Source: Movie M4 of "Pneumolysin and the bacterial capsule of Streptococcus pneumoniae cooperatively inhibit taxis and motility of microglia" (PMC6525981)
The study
The authors expose mouse glial cultures and acute brain slices to lysates of Streptococcus pneumoniae, with or without the toxin pneumolysin and the bacterial capsule, and examine the behaviour of microglia.

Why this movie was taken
It is a mock-treated control, with no bacterial lysate. The culture is a primary mix of astrocytes and microglia from the cortex of newborn C57BL/6 mice; the astrocytes form a monolayer, with microglia among them or on top. It is a single greyscale panel of transmitted light at 37 °C (×10 or ×20 dry objective), with no fluorescent marker, so no colour identifies cell type. No labels, clock or scale bar are visible in the frames supplied; the paper gives about 20 µm as the diameter of an adherent microglial cell. The caption says 60 min at 30 s intervals, but the file has only 31 frames, so the real time per frame is unsure.

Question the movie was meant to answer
How do the cells of an untreated mixed glial culture behave over time, and do astrocytes and microglia differ in this?

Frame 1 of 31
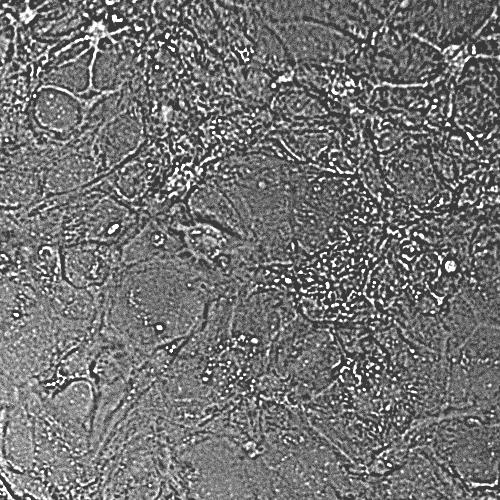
The system is a resting co-culture of two glial types. Astrocytes spread into a joined, adherent sheet that in the brain buffers ions, clears transmitter and supports neurons. Microglia, the resident macrophages, sit on or within that sheet and survey it by remodelling actin at their edges, moving and engulfing debris. No bacterial lysate is present, so this movie sets the baseline for motility against which pneumococcal factors can be judged.

The sheet looks intact and well attached: broad, thin cytoplasm runs from cell to cell without obvious gaps, and dense granules, probably mitochondria, lysosomes and lipid droplets, crowd some regions while thin lamellae stay smooth. Smooth ovals with small internal spots, such as the one at upper left, are probably astrocyte nuclei with nucleoli. A compact cell with an irregular margin and vesicles, at the lower left of the close-up, is a good microglial candidate. A companion copy of this same recording, overlaid with an Iba1 stain made afterwards (Additional file 7), supports this: the microglial marker covers the compact cell, the branched cell at lower left, the tapered process beside the large smooth cell, and much of the crowded region above the broad cell, but not the broad or large smooth cells. The star-shaped cell near the upper left corner lacks Iba1, so it is probably a stellate astrocyte or oligodendrocyte precursor; the one near the right corner stays undecided. I see no widespread rounding or blebbing that would suggest dying cells. One frame cannot show motility, so which cells move is the next test.

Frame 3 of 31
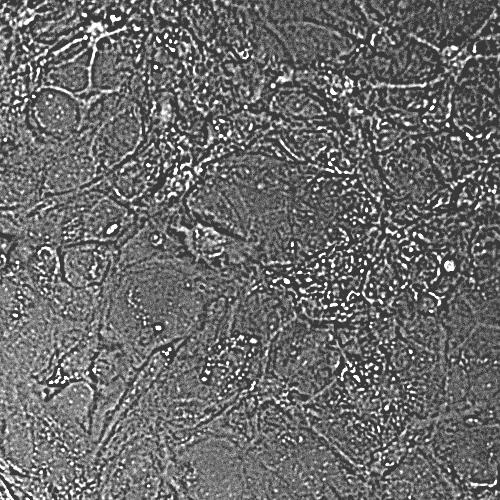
Microglia are already remodelling while the astrocyte sheet holds its place. Nuclei and main cell borders stay put, including the nucleus with several nucleoli at upper left. In the crowded region above the broad smooth cell, by contrast, the granule pattern is almost wholly replaced within two frames. Much of that region carries Iba1 in the companion stain, so this is probably a microglial cell turning over its edges and contents, rather than organelle transport inside an anchored astrocyte; vertical movement of granules could contribute. At lower centre, a bright, folded process tip, lying at the end of an Iba1-positive process, collapses to a faint ring by frame 2 and is almost gone by frame 3, as a ruffle would when its actin disassembles.

The compact microglial candidate remains beside the broad cell, yet its vesicles and lower margin are redrawn, suggesting local membrane and actin remodelling without migration. Below and to its left, the curved edge beside a large smooth cell fades, while the tapered border next to it becomes sharper. A thin process or lamella may have withdrawn or shifted there, but a slight focus change by this frame could exaggerate the effect. The branched cells at the top keep their main arms.

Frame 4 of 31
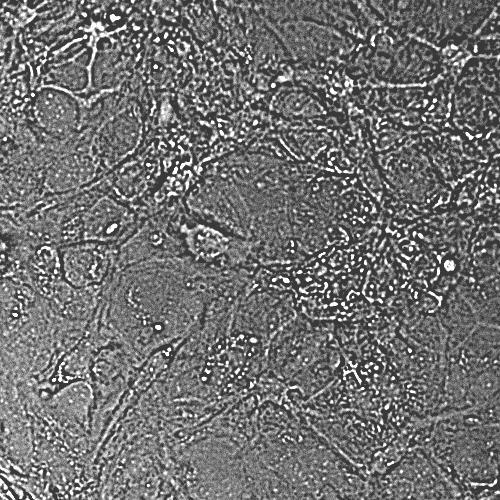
The culture now begins to separate into still and restless parts: the astrocyte sheet stays anchored while a small cell on it reshapes within one frame. The compact microglial candidate beside the broad smooth cell draws in its pointed upper-left extension, and its body becomes a tighter oval with a brighter, more continuous rim around its vesicles. This suggests that actomyosin pulled thin lamella back into a thicker body. Its position barely changes, so this is shape change rather than migration. Loss of adhesion could also round a cell, but I see no blebbing.

The branched cell at lower left keeps its arms, while one process tip swells into a small round knob, perhaps a ruffle or a forming vacuole. The broad cell keeps its outline and fine internal striations, possibly stress fibres, as granules at its margin rearrange. Stable adhesions probably hold these flat cells, though one interval cannot establish a lasting difference in motility.

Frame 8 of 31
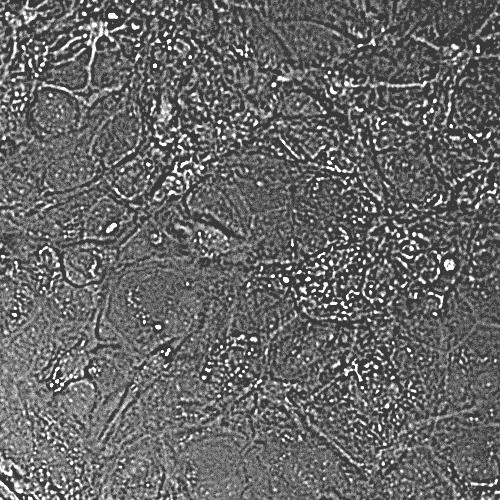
The small cells are cycling between contraction and spreading, while the astrocyte sheet stays anchored. The compact microglial candidate reverses its earlier tightening: its bright rim breaks up, its body flattens along the border of the broad cell, and a lobe reaches out again at its upper left. Renewed actin assembly at the edge probably drives this. The reversal makes lasting detachment or death unlikely, though a slight focus change may soften the rim.

The branched cell at lower left loses its terminal knob early on, and its curved trailing arm then shortens as vesicles gather nearer its body. This favours a short-lived ruffle or swelling at a retracting tip over a stable vacuole, the behaviour expected of a microglial cell and in keeping with its Iba1 stain. Nearby, the tapered process beside the large smooth cell becomes fainter and shorter. The Iba1-positive region above the broad cell again exchanges almost its whole granule pattern, so a third microglial cell is active there.

The astrocyte nuclei hold position, and the broad cell keeps its striations and most of its outline. The difference now looks like active edges against a stationary sheet, with no clear migration by either cell type.

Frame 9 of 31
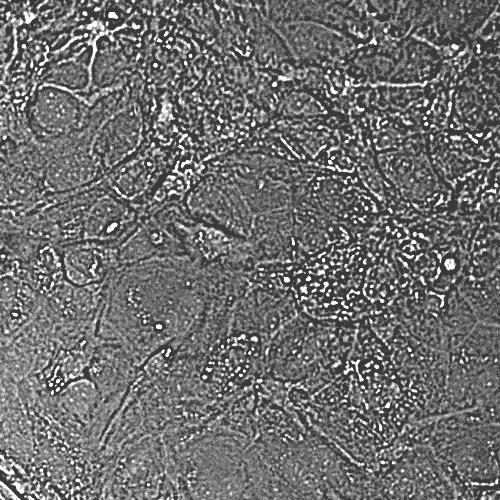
The compact microglial candidate moves further into its spreading phase, while the astrocyte sheet around it stays anchored. The rounded lobe it had pushed out at its upper left is replaced by a thinner, straighter-edged extension, and the body turns from oval to angular, with vesicles still gathered at its centre. Actin-driven lamella growth, followed by new adhesions pulling the edge taut, would produce this shape. The cell remains beside the broad cell, so it still reshapes without travelling.

The tapered process beside the large smooth cell loses much of one border and the granules along its shaft, leaving mainly a single curved edge. It has probably thinned or slid, though focus could hide the second border. A small ring also appears near the junction of processes in the lower centre, perhaps a ruffle closing into a fluid-filled vacuole; whether it lasts will test this.

The upper-left astrocyte nuclei and neighbouring cell borders hold position, with only granules rearranging between them.

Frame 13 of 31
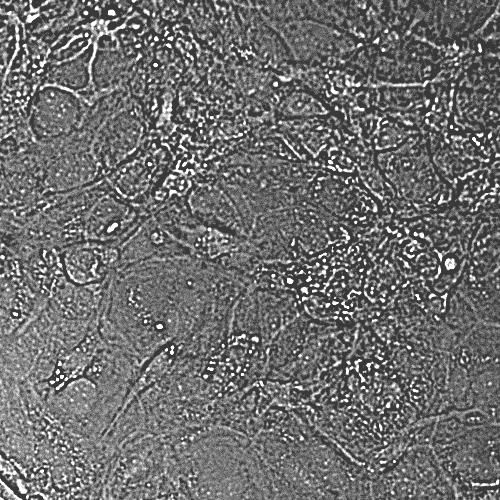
The restless edges keep cycling while the astrocyte sheet holds its place. The compact microglial candidate does not go on spreading: its upper-left extension briefly broadens back into a lobe, then splits into thin folds, and the body ends as a vesicle-filled oval with a narrow tail. It stays beside the broad cell, so protrusion and contraction probably alternate without adhesions firm enough for travel.

At the lower right, a thin, straight process thickens late in the interval, and its tip opens into a small loop. An actin ruffle folding over the tip is likely, though a neighbouring process sliding underneath could look similar.

Beside the large smooth cell, the tapered process regains a second border and widens into a spindle near its upper end, so the lost border I reported was probably thinning or focus rather than lasting retraction. The ring at the lower-centre junction is gone, arguing against a stable vacuole. The astrocyte nuclei hold position; the broad cell's fainter striations may only reflect focus.

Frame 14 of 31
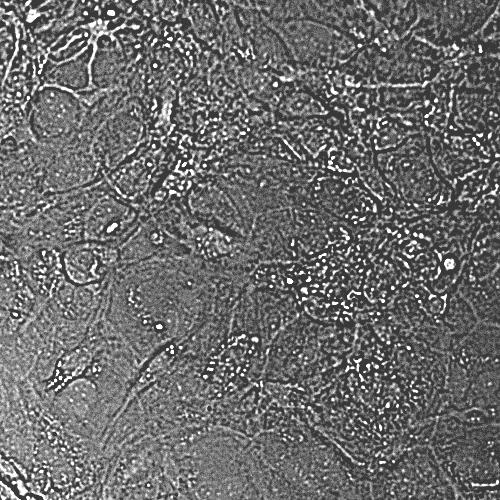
The process at lower right gives up its recent thickening within a single interval, while the granular astrocyte sheet around it stays anchored. Its broad inner shaft narrows and fades into the background, but its outer end persists, and a distinct arched edge still curves over the paired granules there. So the process thins along its base without withdrawing its tip. The process carries Iba1 in the companion stain, so this is probably a microglial lamella flattening or folding back along its shaft, although a small focus shift could hide part of it. The paired granules have kept the same place since the first frame while the edge around them changed, so they probably belong to the sheet below. This reversal weakens my alternative of a neighbouring process sliding underneath.

The compact microglial candidate keeps its vesicle-filled body beside the broad cell, but the thin folds at its upper left become indistinct, consistent with another brief edge collapse without migration. The spindle-shaped process retains both borders and its granules. Astrocyte nuclei and main boundaries hold position.

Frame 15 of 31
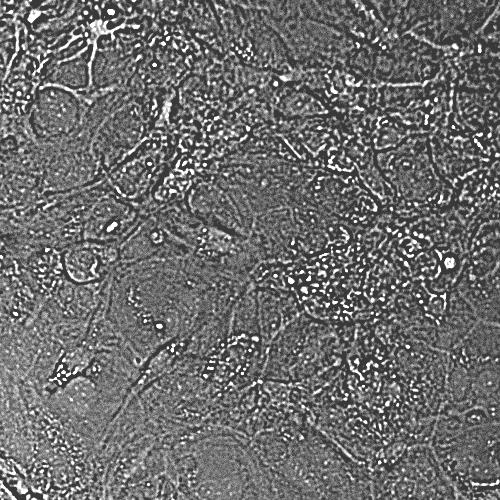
The branched cell at lower left makes the clearest move of this interval, while the granular astrocyte area stays almost unchanged. Its granules draw closer together toward one tip within a single interval, and its internal pattern is largely replaced, consistent with local actomyosin contraction in a microglial cell. In the crowded cell at right of centre, by contrast, most granule clusters keep their shape and place, and its curved lower margin holds. That cell is rich in granules yet is one of the stillest parts of the field, so granularity alone does not mark a motile cell.

The thin edges remain active. Near the end of the long straight process below the granular area, an oval, vesicle-containing outline becomes distinct. It could be a lamella spreading at that tip or an underlying cell coming into focus, so it needs to persist. A small knob also appears beside the spindle-shaped process, at the end of a faint strand, perhaps a short-lived ruffle or a neighbour's process tip.

The compact candidate stays beside the broad cell. I see no migration by either cell type.

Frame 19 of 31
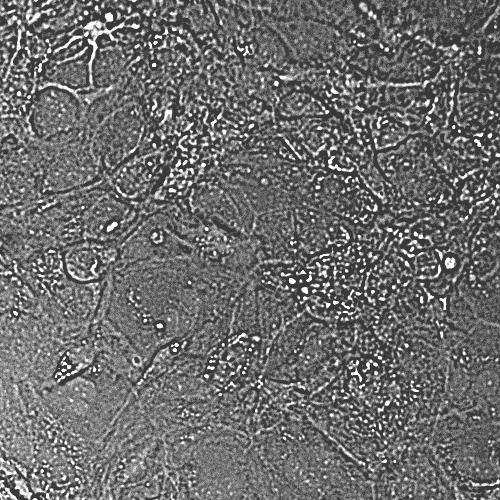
The small, granule-bearing cells gather their contents into tighter compartments while the astrocyte sheet stays anchored. The branched cell at lower left continues the packing seen earlier: its scattered granules become a compact triangular cluster beside a smoother, straighter lower border. Actomyosin contraction between remaining adhesions could gather organelles this way without moving the cell. In the spindle-shaped process, the middle narrows and granules collect in a small rounded swelling at the upper end, suggesting its cytoplasm is being redistributed.

The knob beside that process persists as a small ring, so it is less fleeting than I suggested and could be a vacuole or a stable process tip. The oval at the end of the long straight process is lost, weakening the case for sustained spreading there.

The compact candidate stays beside the broad cell, its vesicles rearranged. Astrocyte nuclei and main borders hold position as granules shuffle between them. I still see local remodelling, without clear migration.

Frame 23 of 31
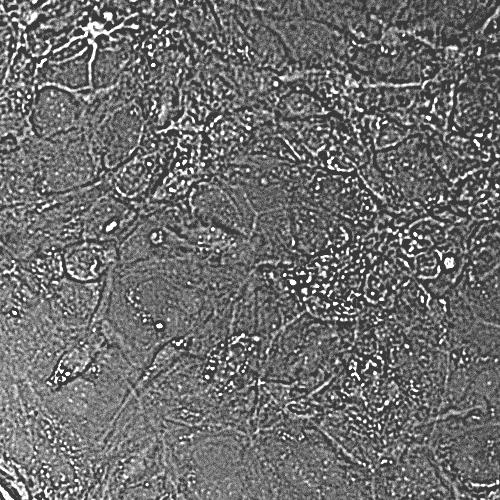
The small cells swing back from contraction to spreading, while the astrocyte sheet remains anchored. The branched cell at lower left keeps its tight granule cluster at first, then opens into a longer, broader oval with granules strung toward its lower tip. The spindle-shaped process also widens in its middle into a thin, triangular sheet. Relaxed actomyosin tension and renewed actin assembly at the edge could produce both changes. The ring beside the spindle disappears midway, so it was not the stable process tip I suggested; it may have been a vacuole or a ruffle that collapsed.

In the crowded region above the broad cell, short branching processes become distinct and change shape, and a rounded granular outline emerges beside them. This is the largest change of the interval, and much of the region carries Iba1 in the companion stain, so microglia extending through the sheet explain it better than regrouped astrocyte granules; a small focus change may sharpen the processes. The compact candidate stays beside the broad cell, and astrocyte nuclei hold position, so I still see reshaping without clear migration.

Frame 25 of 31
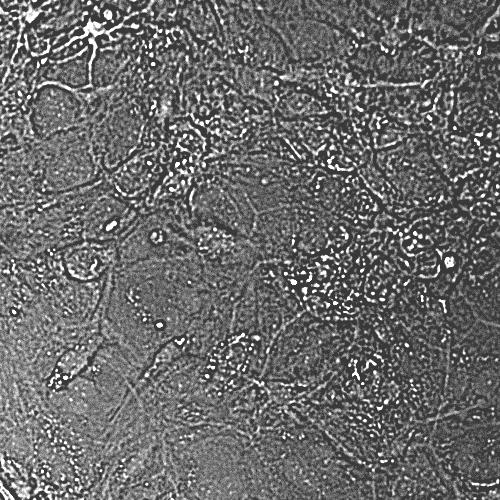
The small, active cells redraw their edges again while the astrocyte sheet stays anchored. In the crowded region above the broad cell, the short branching processes give way within one interval to a curved edge around a group of granules, and that edge persists. With Iba1 stain in this region, this is probably a microglial cell folding its processes into a broader lamella, although focus could sharpen the edge.

The branched cell at lower left sharpens from a broad, irregular body into a smoother spindle, with granules still at its lower tip. The neighbouring spindle-shaped process also loses most of its triangular sheet, so its spreading was brief. Tension between remaining adhesions probably drew both cells taut. At far right, the wavy process becomes straighter and thinner, consistent with tension or an edge collapse.

The compact candidate stays beside the broad cell, and the astrocyte nuclei and crowded granular cell hold position. I still see reshaping without clear migration.

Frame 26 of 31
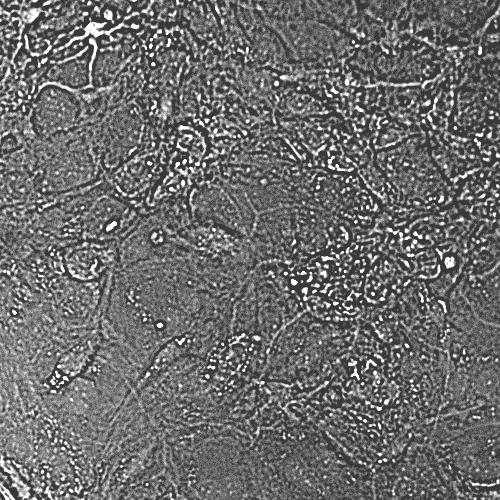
The small cells' edges round up and re-extend again while the astrocyte sheet stays anchored. In the crowded region above the broad cell, the jagged curved edge smooths into a more complete arc around its granules. It has now lasted several frames, which makes a microglial lamella folding back on itself more likely than a chance alignment of astrocyte granules. The branched cell at lower left keeps its granules packed at its lower tip, but short, fine projections become clearer along its side, so its smooth spindle shape was brief. Local actin assembly probably pushes these out.

At far right, the wavy process keeps its thin shaft, while its upper segment thickens into a smooth curve, perhaps a membrane fold or a swelling of cytoplasm. A short, granule-lined outline also emerges below the crowded granular cell; it could be a new process or astrocyte organelles coming into focus.

The granular cell keeps its lower margin, and astrocyte nuclei hold position. I see no clear migration.

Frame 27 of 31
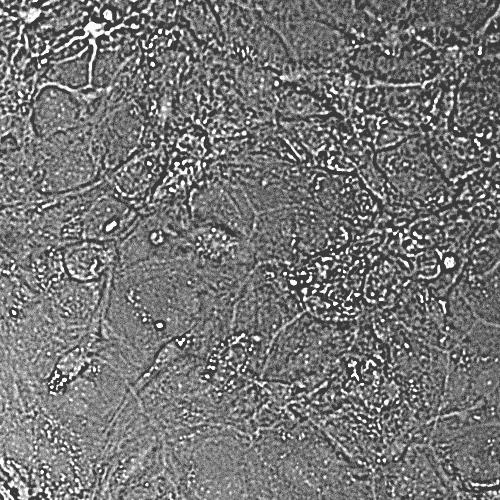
The small cells' edges fold and collapse again while the astrocyte sheet stays anchored. In the crowded region above the broad cell, the smooth arc breaks into jagged pieces around its granules, so the lamella was a passing ruffle rather than a lasting structure. The Iba1 stain in this region favours a collapsing microglial edge over astrocyte granules that happened to line up in focus.

The branched cell at lower left loses most of the fine projections along its side, and its body shortens slightly above the packed tip granules. Actin filaments in such projections probably disassembled as contraction resumed. At far right, the wavy process keeps its shaft, but its curved upper segment shrinks to a small knob, favouring a transient fold or swelling. The small loop at the lower-centre junction also breaks up.

The granule-lined outline below the crowded granular cell fades, so it was probably not a stable process. That cell's lower margin and the astrocyte nuclei hold position, without clear migration.

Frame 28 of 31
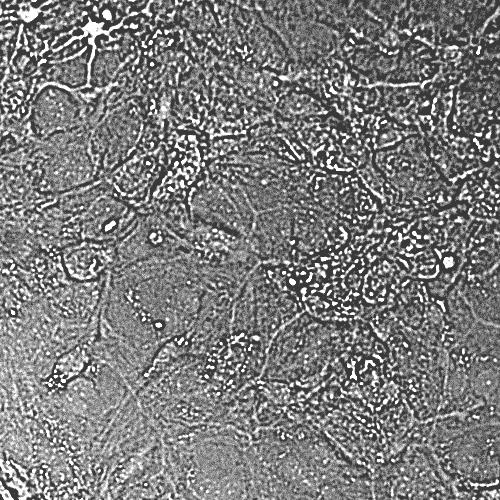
The small cells draw in and gather their contents again, while the astrocyte sheet stays anchored. The main event is in the granular body between the crowded region and the upper-left end of the broad cell, which carries Iba1 in the companion stain: its granules gather into a compact, straight-sided body with a smooth, bright rim along the side facing the broad cell. A microglial cell or arm contracting between its adhesions would look like this, though the whole field is brighter and crisper in this frame and exaggerates the rim.

The spindle-shaped process loses the lower part of its two-bordered shaft, and its middle widens into a shorter, arched body ending in a granule. Cytoplasm probably flowed back as the thin tail retracted or flattened; a focus change could also hide the shaft. The branched cell at lower left keeps its body, but its blunt granule cluster becomes a more pointed tip, fitting local actin-driven remodelling.

The compact candidate, lower along the broad cell, keeps its vesicle cluster. The dark border between the two has been there since the first frame, so it is a lasting cell boundary. At far right, the wavy process's knob lengthens back into a curve, so that fold recurs. Astrocyte nuclei hold position, and neither cell type clearly migrates.

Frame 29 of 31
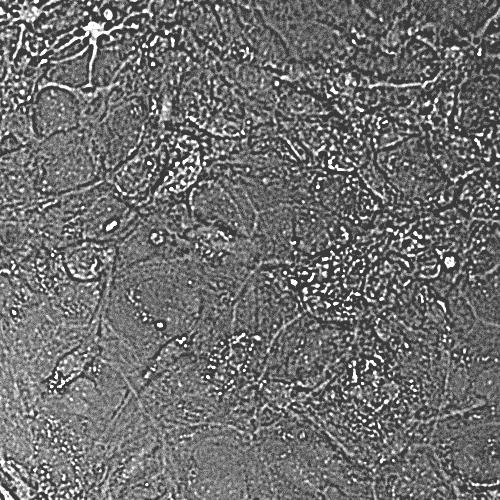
The small cells keep reworking their edges without leaving their places, and the astrocyte sheet stays anchored. The branched cell at lower left holds its elongated body, but the granules in its lower tip line up into short rows and the tip becomes slightly forked. Local actin assembly could split the tip this way while traffic or contraction rearranges the organelles.

The spindle-shaped process looks narrower, and a straight two-bordered strand reappears in line with its lower end. Last time I favoured retraction or flattening of the shaft, but its quick return, with fibres sharpening nearby, makes a focus change more likely.

Under the broad cell, the dark border beside the compact candidate shortens, and a short bright rim curves over that cell's granules. Because the border had lasted through the movie, a microglial ruffle folding up over it is the likeliest cause, with focus as an alternative. A curved edge also returns around granules above the broad cell, so that fold may recur, while the straight-sided granular body beneath it keeps its bright rim. The vesicle cluster of the compact candidate, the astrocyte nuclei and the crowded cell's lower margin stay in place, so neither cell type clearly migrates.

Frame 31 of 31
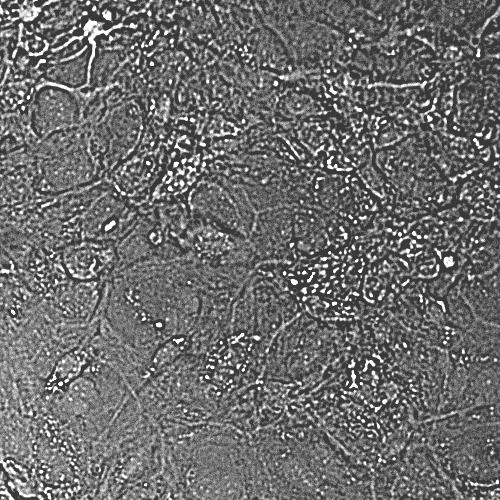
The culture ends as it began: an anchored astrocyte sheet with restless microglial edges on or within it. Above the broad cell, the curved edge lengthens toward its upper left, then breaks up around its granules, another passing fold. The granular body below it loses its continuous rim, and its granules spread into a looser outline, probably as actin-driven spreading follows contraction. The compact candidate throws up a thick, bright ruffle at its upper left against the broad cell, which collapses by the last frame into short folds. The spindle-shaped process bows into a wider, arched body between its two ends, which stay put as though still adhering. Under the broad cell, the dark border returns along its old line, so only a ruffle or focus had hidden it.

Nuclei and the crowded cell's lower margin hold position. Over the whole movie, Iba1-positive cells cover about a quarter of the field but about three-quarters of its most changeable twentieth, and almost none of its steadiest. That fits unstimulated microglia reshaping without clear migration among stable astrocytes. The stain was made after the recording, so cells that overlap or shifted before fixation are less certain, and the uncertain frame interval prevents a rate.

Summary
Astrocytes form the anchored layer of this culture, and microglia remodel their edges on or within it. A companion copy of the same recording (Additional file 7), overlaid with an Iba1 stain made afterwards, gives the identities. At 30 s per frame the movie would last 15 min; if it spans the captioned 60 min, each interval is 2 min. I therefore time events by frame.

Astrocyte nuclei at upper left and most main borders hold position from frame 1 to 31 while granules shift slowly, consistent with organelle transport in well-adhered cells. The Iba1-positive region above the broad cell is the most persistently active, often exchanging most of its granule pattern from one step to the next, with branching processes at frames 21–23 and a curved lamella at frames 24–26. The compact cell tightens by frame 4, spreads by frames 8–9, then alternates beside the broad cell, with a brief ruffle at frame 30. The lower-left cell shortens its trailing arm by frames 8–9, packs its granules abruptly at frames 14–15, and is a lengthened oval by frames 23–31. The neighbouring spindle-shaped process repeatedly widens and narrows. Alternating actin assembly and actomyosin contraction probably drive these changes; in other work Iba1 itself takes part in Rac-linked ruffling and binds F-actin [PMC10215110]. Some fade-and-return events may only be focus. No widespread blebbing, rounding or detachment appears.

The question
Untreated astrocytes and microglia do differ: the flat astrocyte sheet stays in place and mainly moves its organelles, while Iba1-positive cells repeatedly change shape without clear migration. Over five frames the fine pattern keeps a mean correlation of about 0.78 in Iba1-negative areas but only 0.58 in Iba1-positive ones, and the gap holds between areas of similar granularity. About three-quarters of the most changeable twentieth of the field is Iba1-positive, against about a quarter of the whole field. Constant extension and retraction of processes is also how resting microglia survey the brain [PMC5783715].

The movie alone answers only partly, since it carries no marker; the companion stain supplies the cell type. That stain is a single later image, so overlapping cells remain uncertain. The uncertain interval prevents a speed, and this control alone cannot show any effect of pneumococcal lysate.

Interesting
1. The star-shaped cells at the top diverge. The left one keeps its main arms and lacks Iba1, so it is probably a stellate astrocyte or oligodendrocyte precursor. The right one loses its distinct body gradually, mostly between frames 5 and 13, though a straight process nearby persists. It may have flattened, been overgrown by an Iba1-positive neighbour, or left focus. Confidence is moderate for the left cell and low for the right. Focal stacks with GFAP and NG2 staining would test this.

2. The lower-left microglial cell does not return to its starting shape: its curved trailing arm is gone by about frame 9 and stays absent at frame 31, although the later stain shows a thin process still running up from its body. This could be lasting withdrawal of one arm, perhaps a response to imaging or handling. I am fairly sure of the shape change, but not its cause. Longer recordings with a microglial reporter and varied light doses would test it.

3. A thin forked line over the broad cell is faintly visible by about frame 13 and gradually becomes clear by frames 22–31. It lies where there is no Iba1, and similar forks appear elsewhere in the sheet, so a junction where astrocytes meet or a stress fibre is likelier than an overlying microglial process. Slow focal drift could also reveal it. Confidence is low; focal stacks with actin and N-cadherin labelling could distinguish these.

